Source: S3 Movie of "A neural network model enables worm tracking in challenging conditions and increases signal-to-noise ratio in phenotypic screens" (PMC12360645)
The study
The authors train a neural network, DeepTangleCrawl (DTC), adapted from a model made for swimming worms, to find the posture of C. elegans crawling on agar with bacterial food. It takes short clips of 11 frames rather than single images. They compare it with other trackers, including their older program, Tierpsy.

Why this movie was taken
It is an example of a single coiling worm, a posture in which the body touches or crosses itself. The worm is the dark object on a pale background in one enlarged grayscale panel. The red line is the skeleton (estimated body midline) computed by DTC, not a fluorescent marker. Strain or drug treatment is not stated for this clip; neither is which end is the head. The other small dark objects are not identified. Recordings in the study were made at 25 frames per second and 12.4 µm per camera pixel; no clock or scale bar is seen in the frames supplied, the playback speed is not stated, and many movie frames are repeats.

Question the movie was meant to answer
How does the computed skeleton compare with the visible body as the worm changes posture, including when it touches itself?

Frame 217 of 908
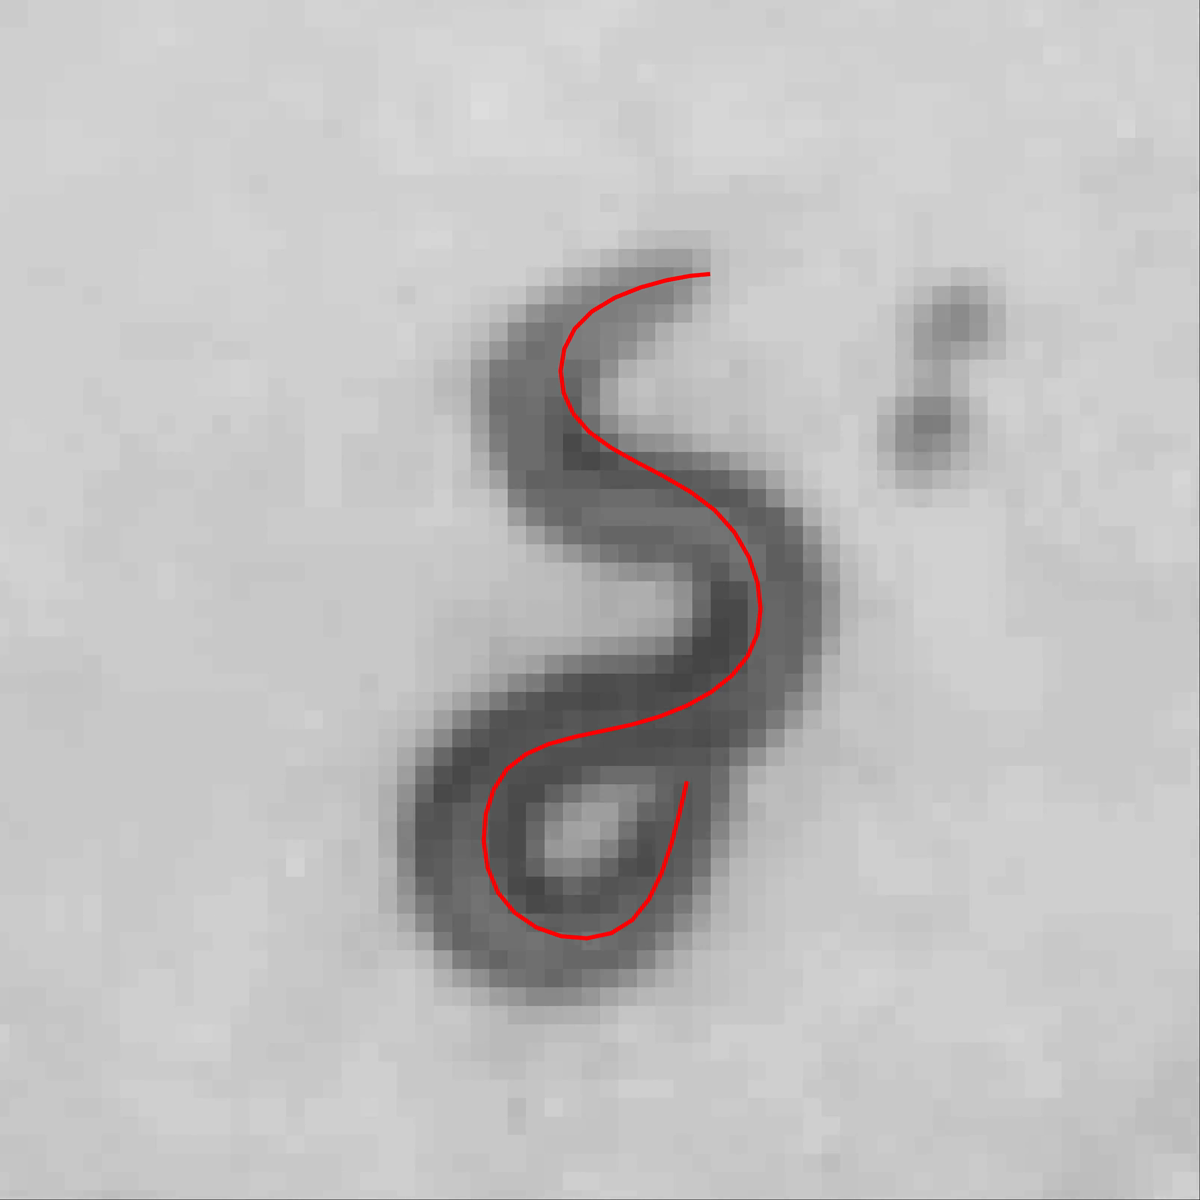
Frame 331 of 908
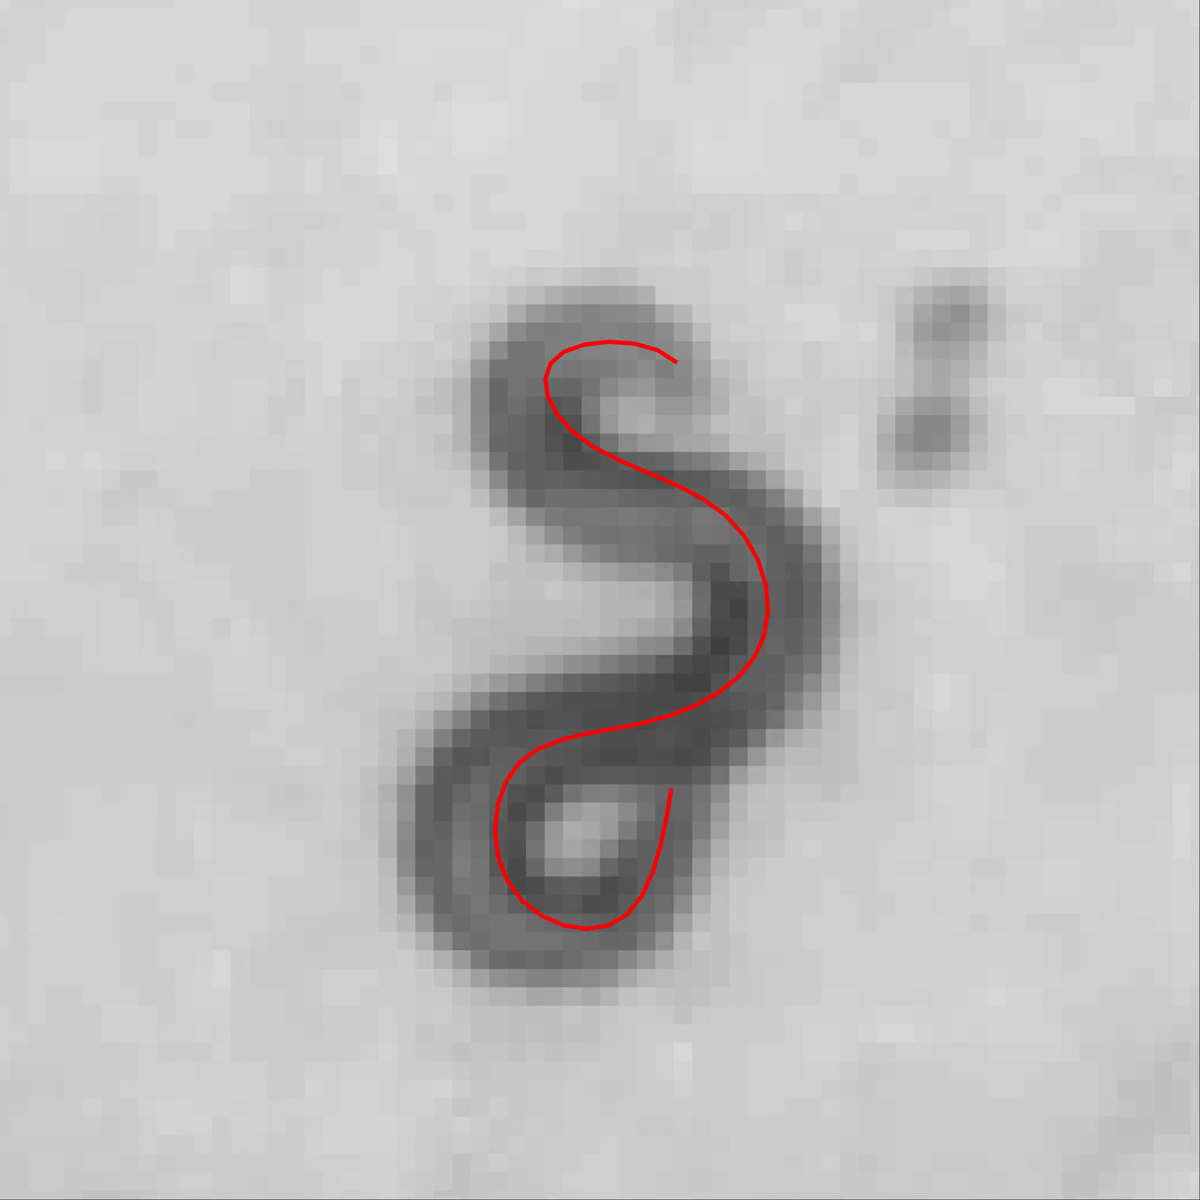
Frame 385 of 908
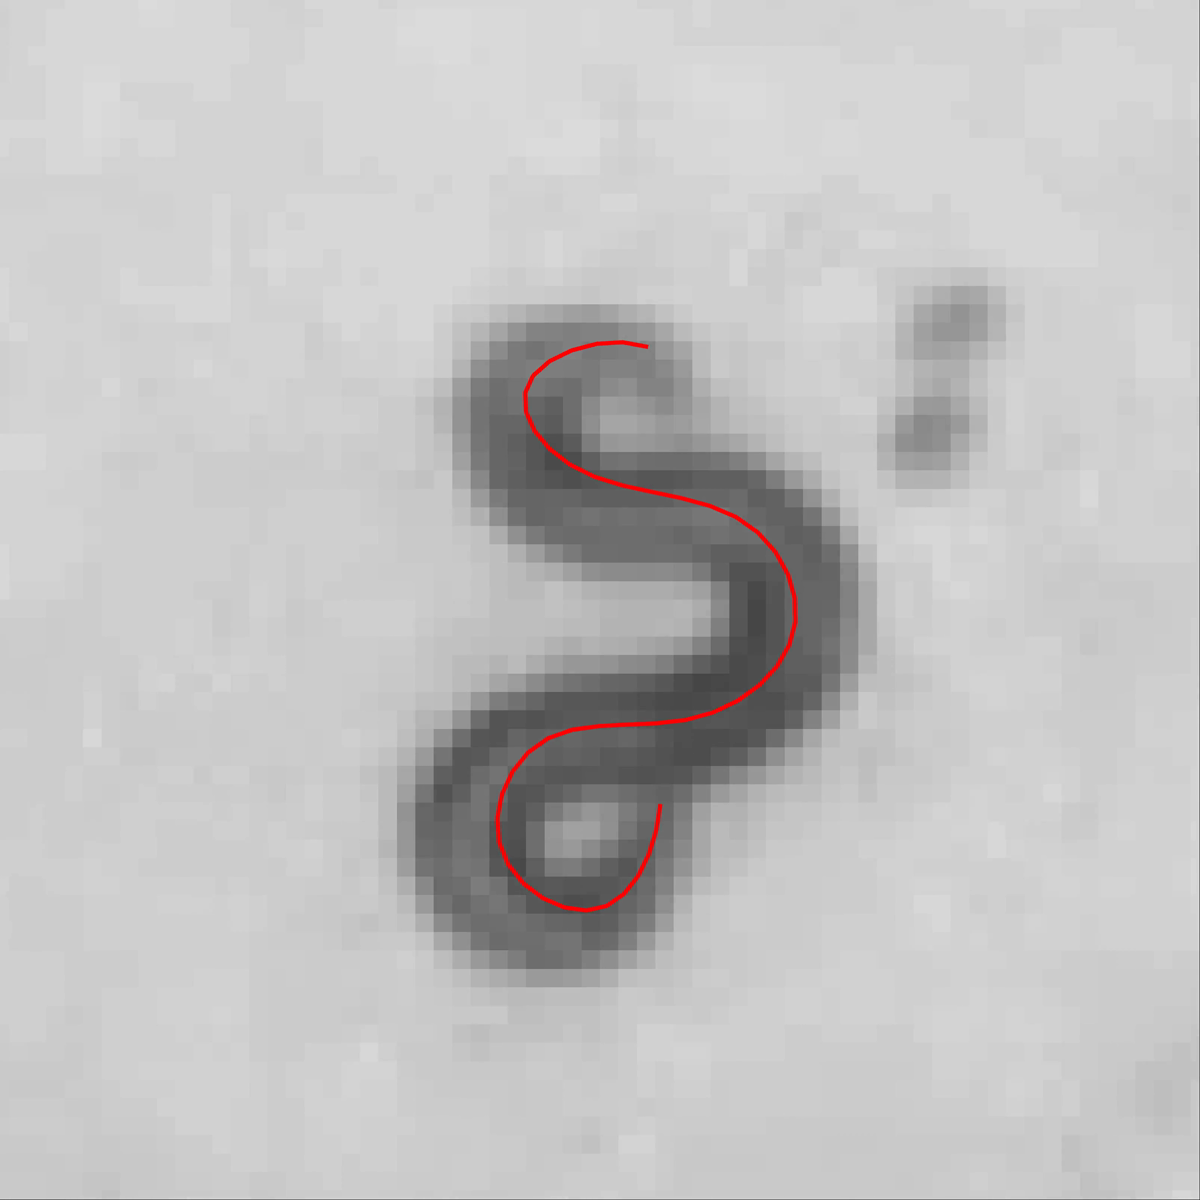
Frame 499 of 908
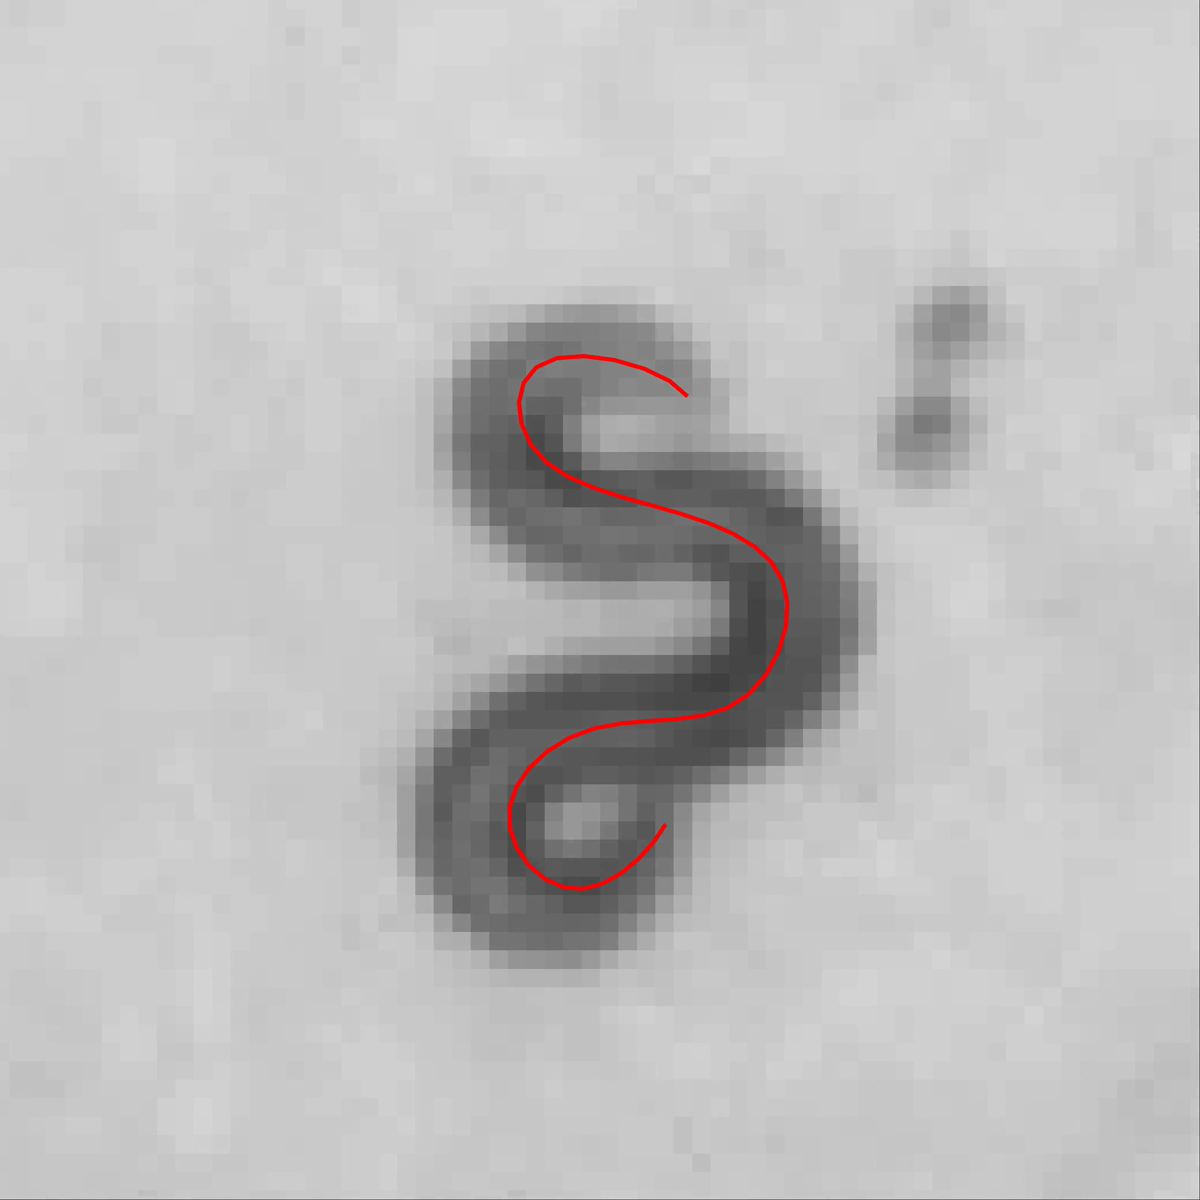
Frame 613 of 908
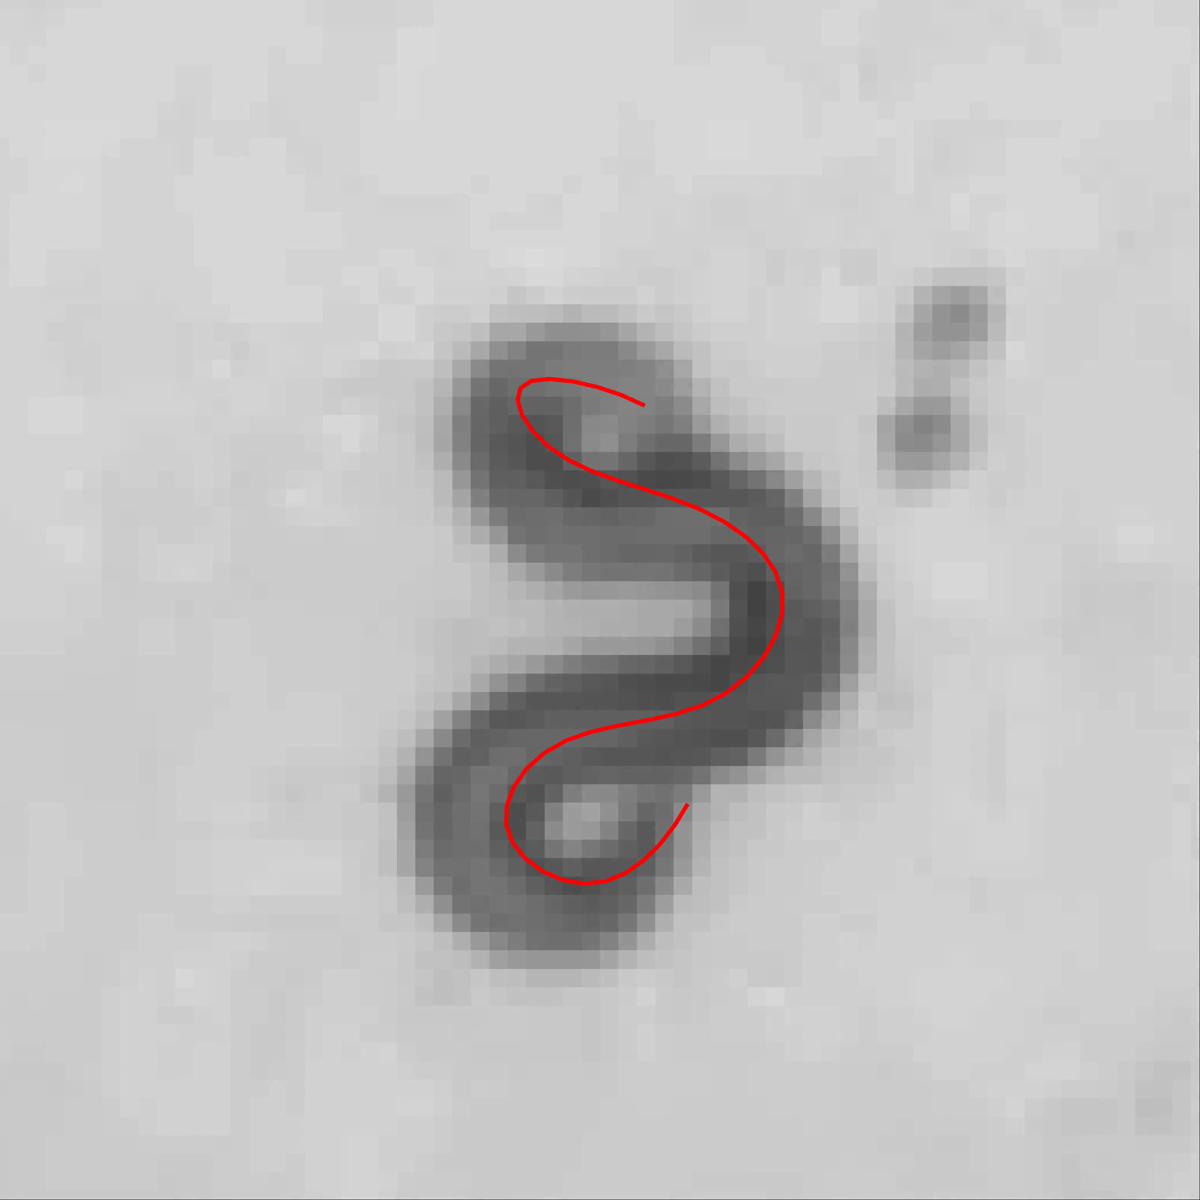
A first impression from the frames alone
The 'non-travelling' bend may be a travelling one: the bulge stays fixed on the agar while the body slides through it. The notes treat a bulge that keeps its place as evidence that no wave is moving. Established knowledge: in crawling with little slip on agar, bends stay nearly fixed on the substrate and move along the body. The notes' by-eye trace gives about 380 to 475 µm from paler tip to bulge over frames 217-841, with the part beyond it shortening by about 80 µm. The frames also show the dark stretch entering the bulge and the other tip withdrawing. In body coordinates the bulge therefore probably moved away from the paler tip by about a tenth of body length. Inference: this would be very slow forward-type propagation if that end is the head, so bend passing would be slowed and not absent. It partly revises the summary's 'propagation is weak'.

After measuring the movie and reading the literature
A stalled, coiled worm still creeps through bends
In one movie of one curled worm that looks almost frozen, the body slid a little along its own curves, so its bends ended up roughly 5 to 9% of a body length further from its paler end.

What could not be tested comes first. There is no clock, so no speed; no organ is resolved, so the head is inferred; and there is one worm and one episode.

The question is whether a coiled worm that seems parked in an S is still, or slides through a bend that stays put. On agar, worms follow their own track, so bends stay and the body passes through (PMC3391229). A stationary bulge is therefore no proof that no wave passes.

I masked the red line, reduced the movie to camera pixels and found drift of 0.4 px or less. A tube model fitted to the visible body put the bulge 371 µm from the paler tip in frames 113-281, 425 µm in 500-790 and 456 µm in 850-905. Other starts, brightness and length gave the same rise. The whole curvature pattern moved 9% of body length away from that tip.

The needed test was a landmark. Brightness marks moved past the bulge towards the paler tip on both sides of the body: about 4 px on the side clear of the folded head, and 5.5 px on the other. The body did slide through the bulge.

Several measurements speak against the simple account. Landmarks moved only 51-77% as far as the fit says, and in frames 200-290 the two drift in opposite directions by about half a pixel. A fair size is 5-9% of body length. Motion is episodic: most falls in frames 300-500 and 800-905, and landmarks are flat over 500-795. An opposite 3% shift came first, though from only two early fits. The bulge itself moved about 29 µm on the agar.

So the reader was right that bend passing was not absent, and right about size and direction, but 'very slow propagation' goes too far. If the paler end is the head, as its pale front suggests, a paused worm making one or two small forward adjustments fits as well. In S1, 7 of 34 tracks also had net shifts below 10%, but several of those seem to have moved to and fro, and playback may differ, so S1 neither supports nor excludes a special slowing.

The paper plots this worm in Fig 3C: curvature at one site stays one-signed and slowly deepens. It is called persistent high curvature, and I found no measure of bend passing. That the wave continues within coiled turns is known (PMC5030097). What remains is a small, sound correction about one worm.

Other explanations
These overlap and do not sum to one.
1. Only the ends curl and the bulge keeps the same body point (the stated refutation). Against: landmarks move about 4-5.5 px past the bulge. 10%.
2. Fit artefact from hidden ends or fixed length. For: tail hidden until about frame 800; the 76-px fit flipped its tail end over about frames 365-500; the fit exceeds the landmarks. Against: refits agree and landmarks do not use the ends. Likely part of the size; 5% as full cause.
3. Shading from the head folded on the neck. For: the contact side shifts more (about 5.5 against 4 px). Against: the clear side also shifts. 7% as full cause.
4. Brightness tied to posture, such as dark inner sides of bends. It would hide sliding and may explain the low slope; not separable here.
5. Local stretch or shortening. For: the neck mark moved about 7 px, more than marks near the bulge. 10%.
6. A paused or dwelling worm making small forward adjustments, with no special slowing of the wave. 7 of 34 S1 tracks had net shifts under 10%, but several of these covered 80-120 px of centroid path, which suggests going to and fro (or jitter) and not holding still, so the match is weaker than it looks; playback rates are not known to agree. Not excluded, 50%.

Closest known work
Nearest: PMC5030097 (opened, passages). In coiled turns the body wave keeps progressing and coils are a superposition of wave and head-curvature pulse. Same: wave continues within a coil. Differs: brief turns and escape responses, not a long near-still posture.
PMC3391229 (opened, passages): without slip, the body follows its trail and the curvature wave passes back. Same principle; here a 5-9% shift with slip.
PMC10066365 (opened, passages): a VAChT inhibitor causes abrupt pausing, then coiling. Similar look; no bend-passing measure in passages read; treatment of this clip is unstated.
PMC3341389 (opened, passages): spiroindolines cause coiling, loopy movement; no wave measure in passages read.
PMC8144879 (opened, passages): the earlier screen, curvature and speed features; no passage of bends through coils in passages read.
Left as new: only the measured small, episodic body-coordinate shift in this one long-held coil.

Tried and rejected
Free-length tube fits put false hooks on the ends; replaced by fixed length and a stiffer curve. The first reduction script returned nothing; redone in a check. A steepest-edge landmark jumped between two edges, so pattern correlation by side was used. The coarse whole-percent lag used on S1 gives 11% in total on the main movie from 113 onward, near the 9% estimate. DTC's red line was not used for lengths, because it leaves the visible midline and misses or overshoots tips. The drift estimate in a check was contaminated by the worm; replaced in a check. No speed is given: playback and repeats are unknown.

